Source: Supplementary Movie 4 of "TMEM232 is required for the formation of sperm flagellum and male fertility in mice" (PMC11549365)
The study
The authors deleted a 9297-bp fragment of the Tmem232 gene in C57BL/6 mice with CRISPR-Cas9, and compare knockout (Tmem232-/-) with wild-type (Tmem232+/+) males to test what the protein, which is enriched in testis, does in sperm.

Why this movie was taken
It is part of the sperm quality tests. Sperm from the caudal epididymis of adult males were incubated under capacitating conditions for 10 min and filmed. Movies 3 and 4 are a wild-type/knockout pair; from the order in the text this one should be the knockout, but the caption gives only the number and the frames carry no genotype label. Single panel, greyscale transmitted light, many sperm in one field; no fluorescent marker is visible or mentioned. Frame interval, magnification and scale are not stated, and no clock or scale bar is printed.

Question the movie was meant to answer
After incubation under capacitating conditions, do these sperm move, and how do their flagella behave?

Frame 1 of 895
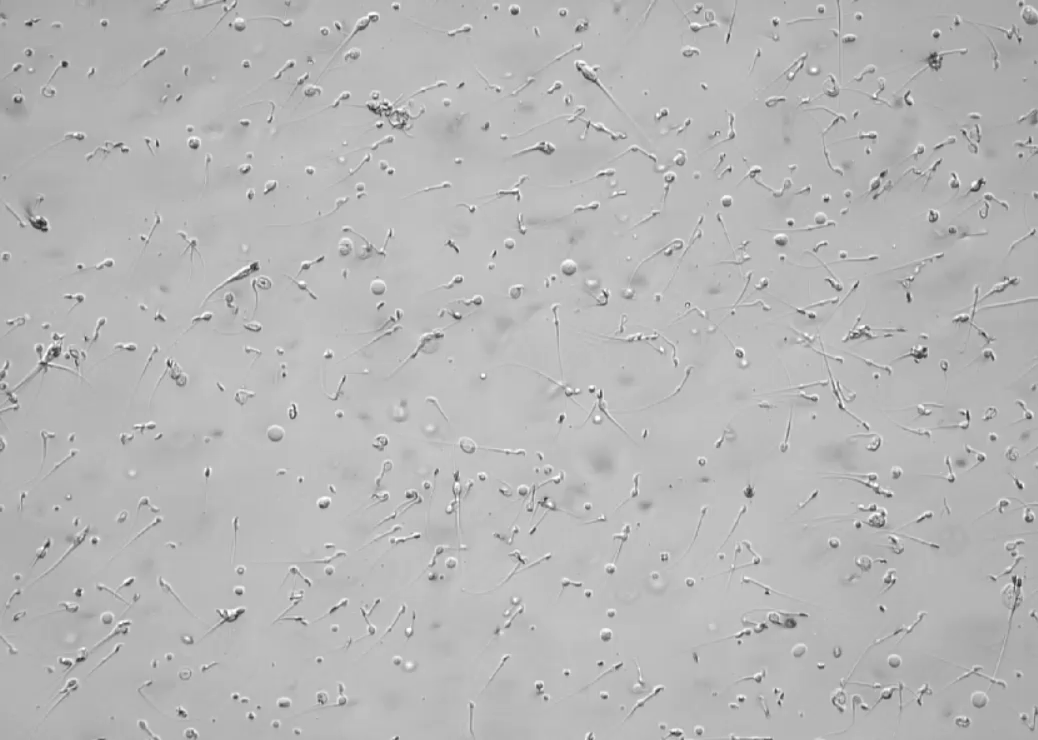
These are mouse sperm from the cauda epididymis, each a hooked head on a long flagellum. The flagellum's mitochondria-wrapped midpiece joins the principal piece at the annulus, and dynein motors slide the microtubule doublets of the axoneme to bend it. In capacitating medium, bicarbonate normally raises cAMP through soluble adenylyl cyclase and PKA, speeding the beat, and calcium entering through CatSper channels later drives the deep, whip-like bends of hyperactivation. Ten minutes of incubation therefore tests mainly whether the flagellum can be activated and propel the cell; full capacitation in mouse takes about an hour or more. The order in the text suggests these cells lack TMEM232.

The population already looks structurally abnormal. Some sperm have fairly straight tails, but many flagella are sharply kinked, folded back or coiled into loops, and several cells carry a swelling along the flagellum near the head, probably retained cytoplasm from incomplete remodelling. Other sperm lie bundled or clumped. The many free round bodies may be shed cytoplasmic droplets, detached heads or immature germ cells. One still frame cannot show whether any flagellum beats: a bend that keeps its shape over later frames would point to a fixed defect, one that travels along the tail to a working axoneme.

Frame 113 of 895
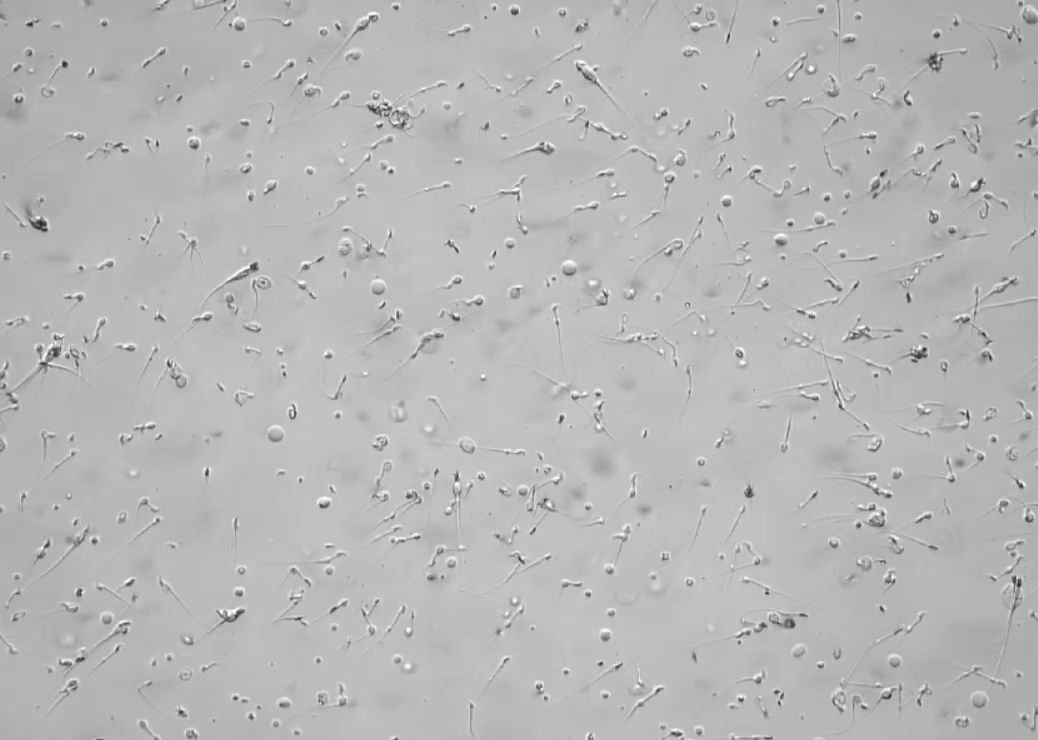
Nearly the whole population is failing to swim. Heads, kinked midpieces and looped tails keep their positions and shapes throughout, so these bends are set deformities rather than waves travelling along an axoneme, as the first note proposed as a test. Adhesion to the glass alone would not explain this, because a tethered but active sperm should still lash its tail. More probably the axonemes are unpowered, mechanically blocked or in dead cells; the movie cannot separate these, and faint twitching of thin distal tails could be missed.

At least two cells near the centre are exceptions. One swings its curved flagellum to a straighter, downward-pointing posture while its head stays almost in place, and a clumped cell nearby refolds early, then largely holds its new shape. Some dynein-driven bending therefore probably survives, but it turns or flexes these cells without carrying them forward. No progressive swimmer is evident, nor the repeated deep bends of hyperactivation.

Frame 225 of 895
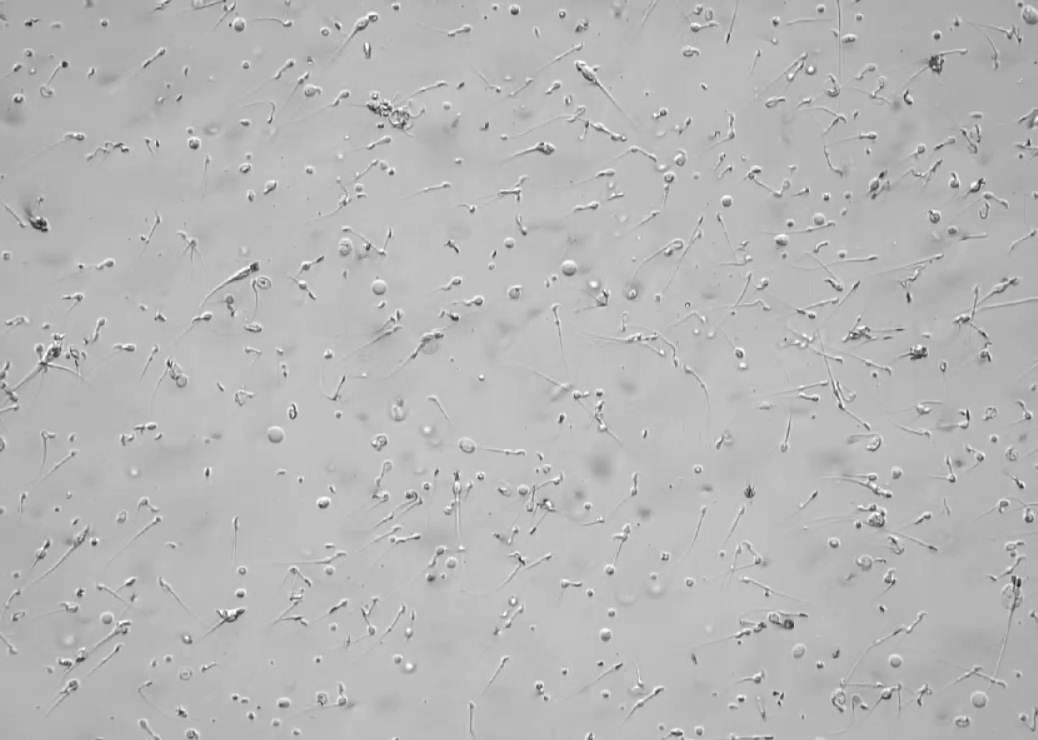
At least one sperm can swim, so the earlier finding of no progressive swimmer now needs correcting for this rare cell. It enters at the top edge of the field around frame 147, passes the dense clump and advances in a slightly wavering line by about two visible sperm lengths, ending with its head against a resident sperm. Its midpiece bends deeply to one side and then the other while its head swings and turns on edge, so its axoneme is beating actively. It carries a small swelling at the far end of the midpiece, probably a cytoplasmic droplet near the annulus. A curled cell that it strikes near the edge is turned upright and stays so, while bodies off its path hold still; bulk flow is therefore an unlikely cause.

The tethered cell near the centre keeps its head almost in place as its flagellum swings further outward, with brief flicks back (around frames 163 and 185). Rapid reversals favour dynein-driven bending over passive settling, but give no net travel.

The rest keep the same kinks and coils. If these are knockout cells, motility is severely reduced rather than abolished, perhaps because flagellar assembly varies from cell to cell.

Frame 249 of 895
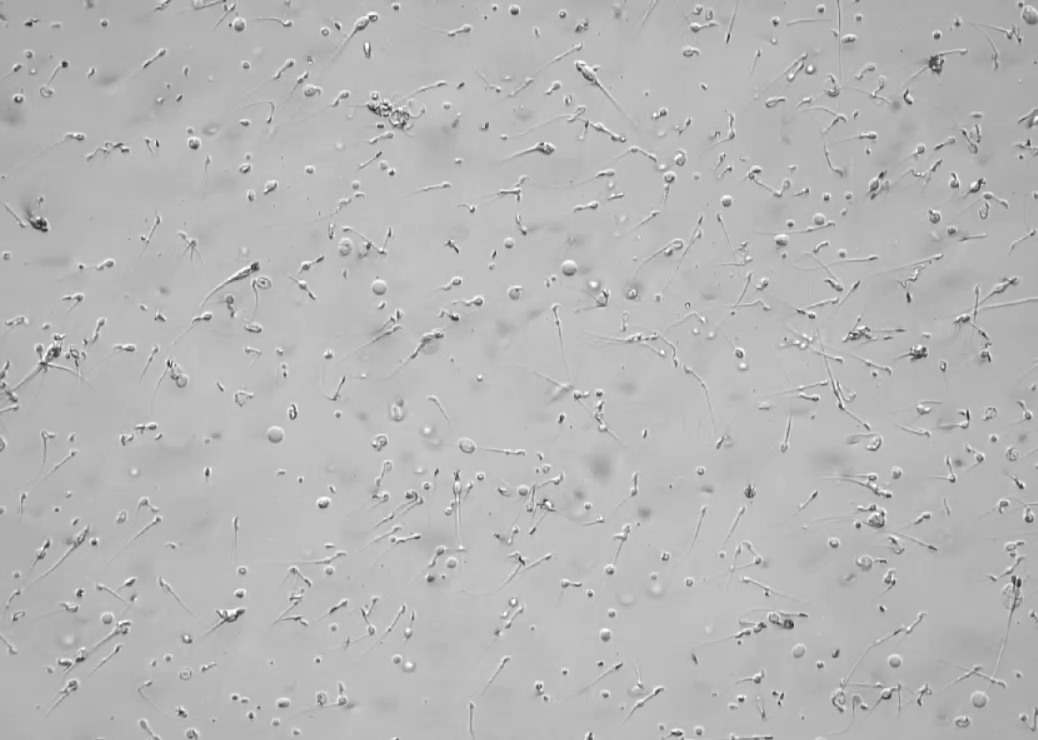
The swimming sperm slows but does not stop. For the first part of the interval its head presses against the resident cell it had reached and swings from side to side beside it. It then works past, trailing its flagellum over the resident, and comes out among the sperm and round bodies just beyond. Its advance falls to roughly half its earlier pace, a little under half a sperm length, while its midpiece goes on bending deeply in alternate directions. Dynein-driven thrust therefore continues, and the slowing coincides with contact, so obstruction by the neighbour is the likelier cause than a failing beat.

The tethered cell near the centre flicks its flagellum inward and out again (around frame 241) while the head holds its place. Successive swings in opposite directions strengthen the case for a working axoneme.

Nearly all other flagella keep their kinks and coils, so the immotility persists. The swimmer's bends are deep, but it still moves forward, so this is not clearly hyperactivated beating.

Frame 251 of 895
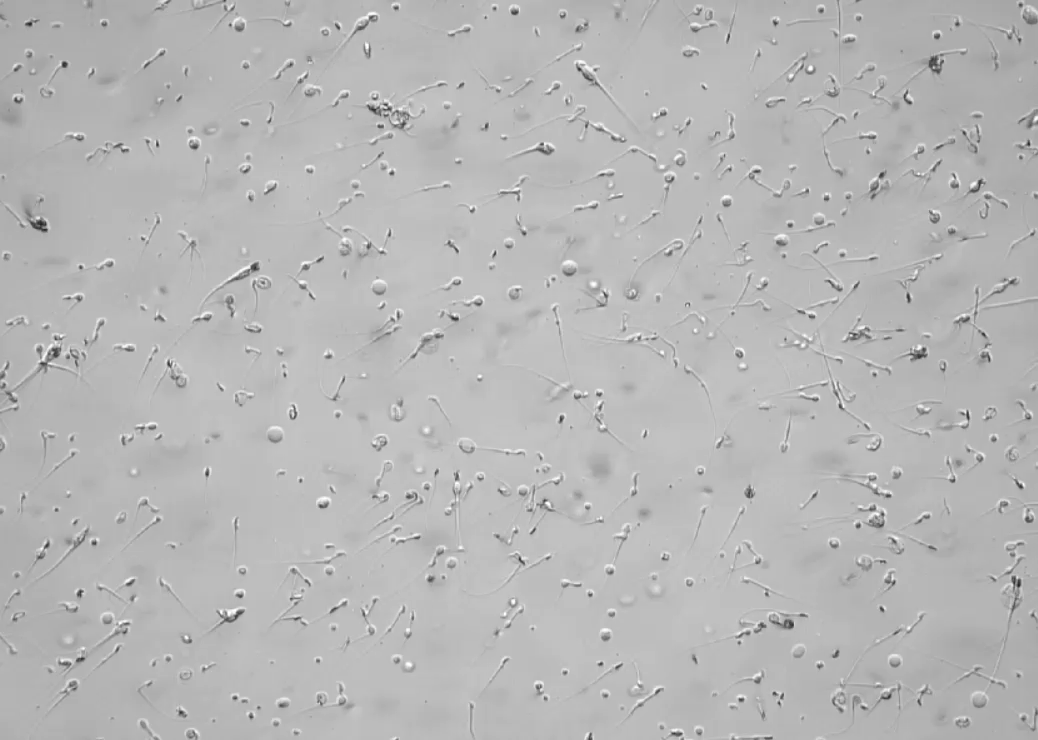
Almost all of these sperm remain immotile across this very short step, with heads, kinked midpieces and coils holding their places. The exception lies among the sperm and round bodies below the dense clump, where the swimming cell goes from a short, compact profile to an extended diagonal one. This fits one phase of the side-to-side bending it showed just before, with the head swinging across as the midpiece bends, although two frames alone could not separate a bend from a roll.

Many other cells now show long, thin distal tails, but this is sharper image encoding, not growth or straightening. It is still informative: these cells have a principal piece, so a missing tail cannot explain their immobility. That leaves axonemal power, midpiece deformity or cell death as candidates. The earlier caution about missed distal twitching still stands.

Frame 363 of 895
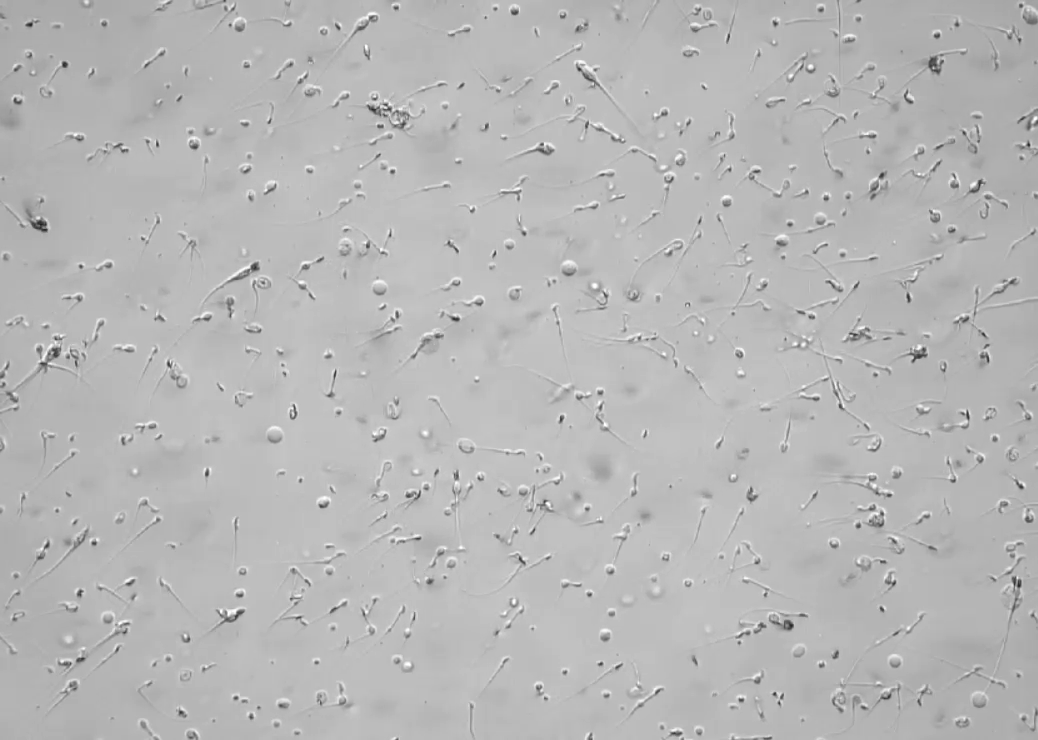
One sperm swims on vigorously, so progressive motility, though rare, is sustained. Free of the resident that had slowed it, it advances about three and a half visible sperm lengths through the crowd. Its midpiece bends deeply to alternate sides and its distal tail trails behind; similar bent postures recur at frames 271, 281 and 291, about ten frames apart, as a repeating beat would give. The small swelling at the end of its midpiece does not stop it.

Its passage also tests the still cells. A bent resident sperm is swung upright as the swimmer brushes past (around frames 287 to 297) and then stays in its new posture, and coiled and folded cells farther along are turned in the same way. These cells are therefore not firmly glued in place, yet show no beat of their own when disturbed, which makes adhesion alone a weaker explanation for them.

The tethered sperm near the centre swings its flagellum slowly outward, from a downward curve to a diagonal, interrupted by many quick flicks back the other way, while its head hardly moves. Quick reversals point to dynein-driven bending rather than fluid drag. Elsewhere, kinks and coils persist and no further swimmers are recruited.

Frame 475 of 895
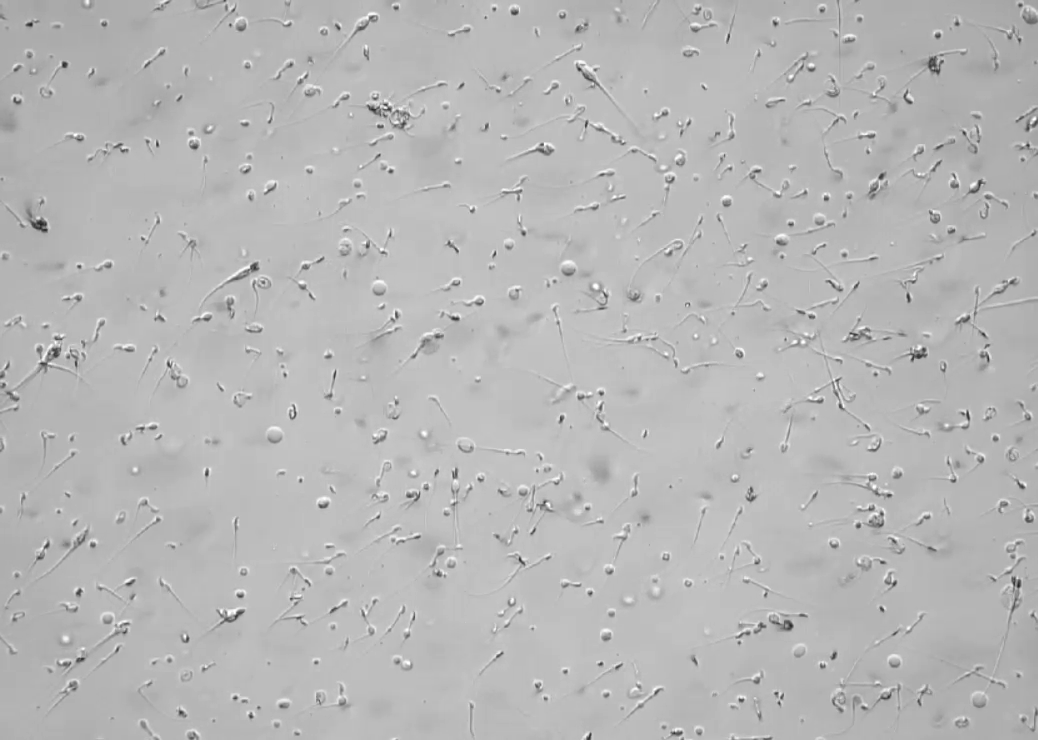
The one free swimmer crosses the rest of the field and leaves it. After a short delay against a group of sperm early in the interval, it advances more than two visible sperm lengths with the same deep, alternating midpiece bends, passes behind a straight-tailed sperm and goes out at the bottom edge around frame 437. Counting from its entry, one axoneme has carried its cell about eight sperm lengths through a population that is almost entirely still. Several cells it touches turn and stay in their new postures without starting to beat.

The tethered sperm near the centre keeps bending without travelling. Its flagellum, a downward diagonal at the start, swings further outward and by the end lies almost level, reaching toward a round body that was already there, while its anchored end barely moves. Brief flicks back toward its earlier direction interrupt this slow turn, so dynein-driven bending is much likelier than a passive pivot.

Around the left-hand clump and multi-tailed bundle, the sperm keep the same kinks, loops and positions. A few blurred, round bodies there drift slowly, probably in fluid motion, while nearby sperm neither swim nor visibly drift. No second swimmer or clearly hyperactivated cell appears.

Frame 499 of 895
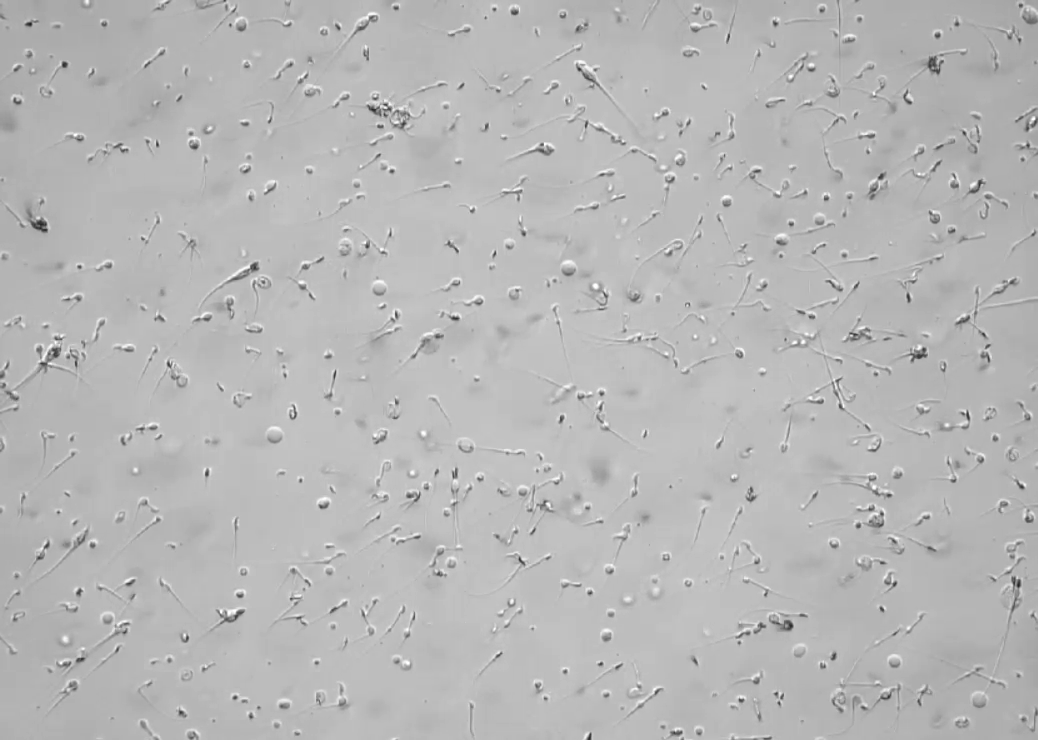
The tethered sperm near the centre is probably still bending its flagellum actively, but it still goes nowhere. For most of the interval its free end lies against or beside the neighbouring round body. Around mid-interval it dips away to a flatter, lower posture, then returns within a few frames and finishes slightly more steeply inclined toward that body. The anchored end and the round body barely move, so local flow or a purely passive pivot now looks less likely than dynein-driven bending. This quick excursion also suggests that the flagellum can move faster than the widely spaced postures in earlier notes implied, although one dip does not establish a regular beat or its frequency.

The surrounding sperm, including the crossed and bundled cells nearby, keep their kinks and positions. No new progressive swimmer or hyperactivated cell appears, so residual axonemal activity in a rare cell still does not amount to useful propulsion.

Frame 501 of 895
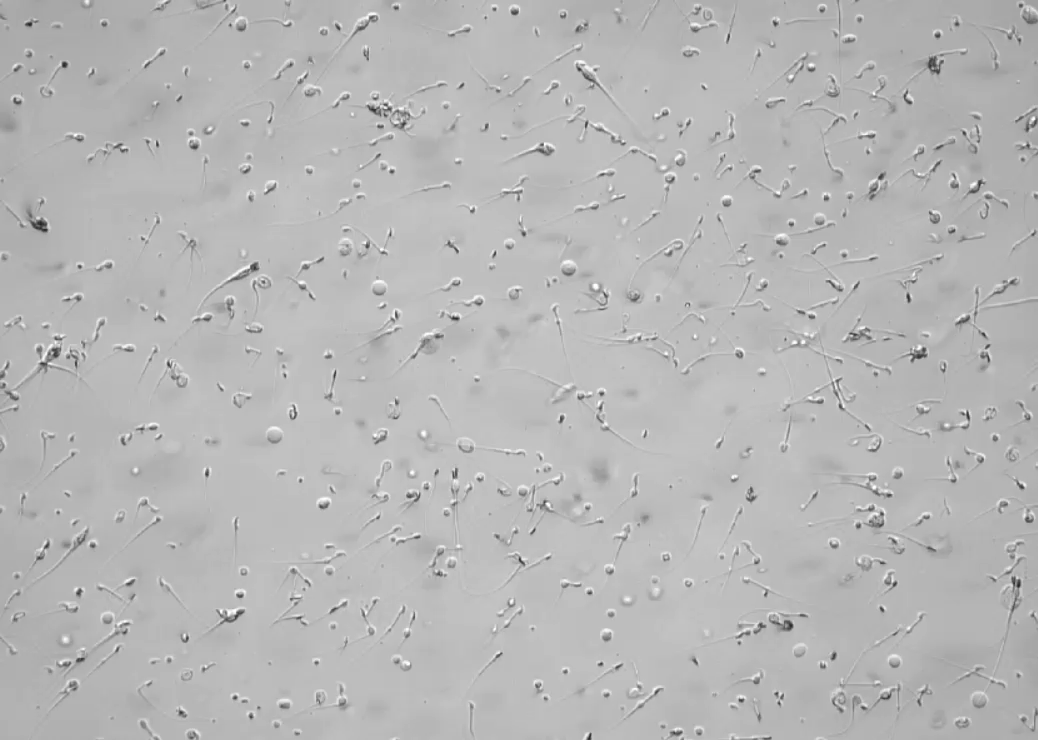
Nothing biological has visibly changed across this very short step: the sperm keep their positions, kinks and coils, and the tethered cell near the centre also holds its posture. Long, thin distal tails reappear on many cells at once, but this is again sharper image encoding, not flagellar movement or extension.

The clearer view does help locate the deformity. In the upper left, one sperm's flagellum turns back in a tight hairpin a short way behind the head, then continues as a long, smooth arc. In this cell a principal piece is present, and the sharp bend lies nearer the head, probably in the midpiece or close to the annulus, although that junction is not resolved. Bending there could be fixed by retained cytoplasm or by weak midpiece structure, and would misdirect any thrust from the tail beyond it. Other sperm have fairly straight, well-extended tails yet also stay in place, so folding alone cannot explain the immotility; weak axonemal power, adhesion or cell death remain possible.

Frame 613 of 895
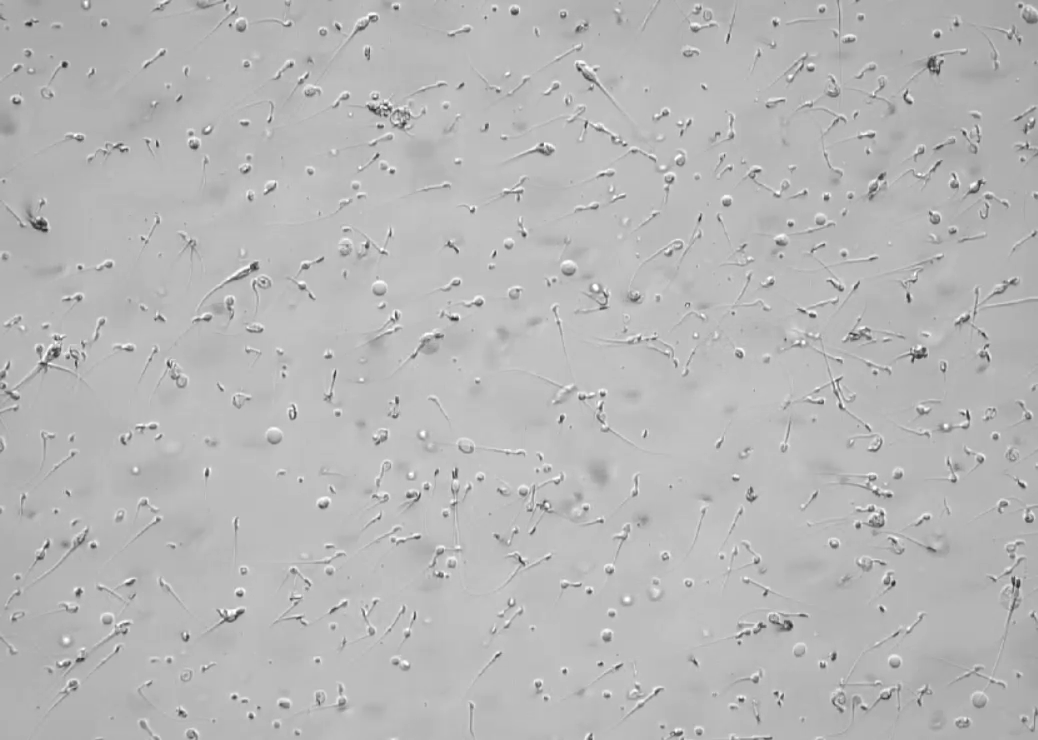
The tethered sperm near the centre keeps beating and turning without gaining ground. At the start its free end reaches out at a shallow slope to the neighbouring round body. Over roughly the first two thirds of the interval it swings away from that body in steps, and by the end stands much more steeply, while the anchored end and the round body stay almost in place. Quick flicks back toward the shallower posture interrupt the turn, each lasting only a few frames. The contact was therefore not a lasting attachment, and dynein-driven bending is strongly favoured: slow fluid drag would not produce brief reversals confined to one flagellum. The pattern suggests irregular, asymmetric bending rather than a steady symmetrical beat.

A few small free bodies nearby shift slightly, so weak fluid motion is also present, but the adjacent kinked and crossed sperm do not move with them. Those cells are probably held in place as well as inactive. Throughout the field, hairpins, coils and straight tails alike keep their shapes, with no new progressive swimmer or clearly hyperactivated cell. Prolonged incubation in view is still not recruiting motility.

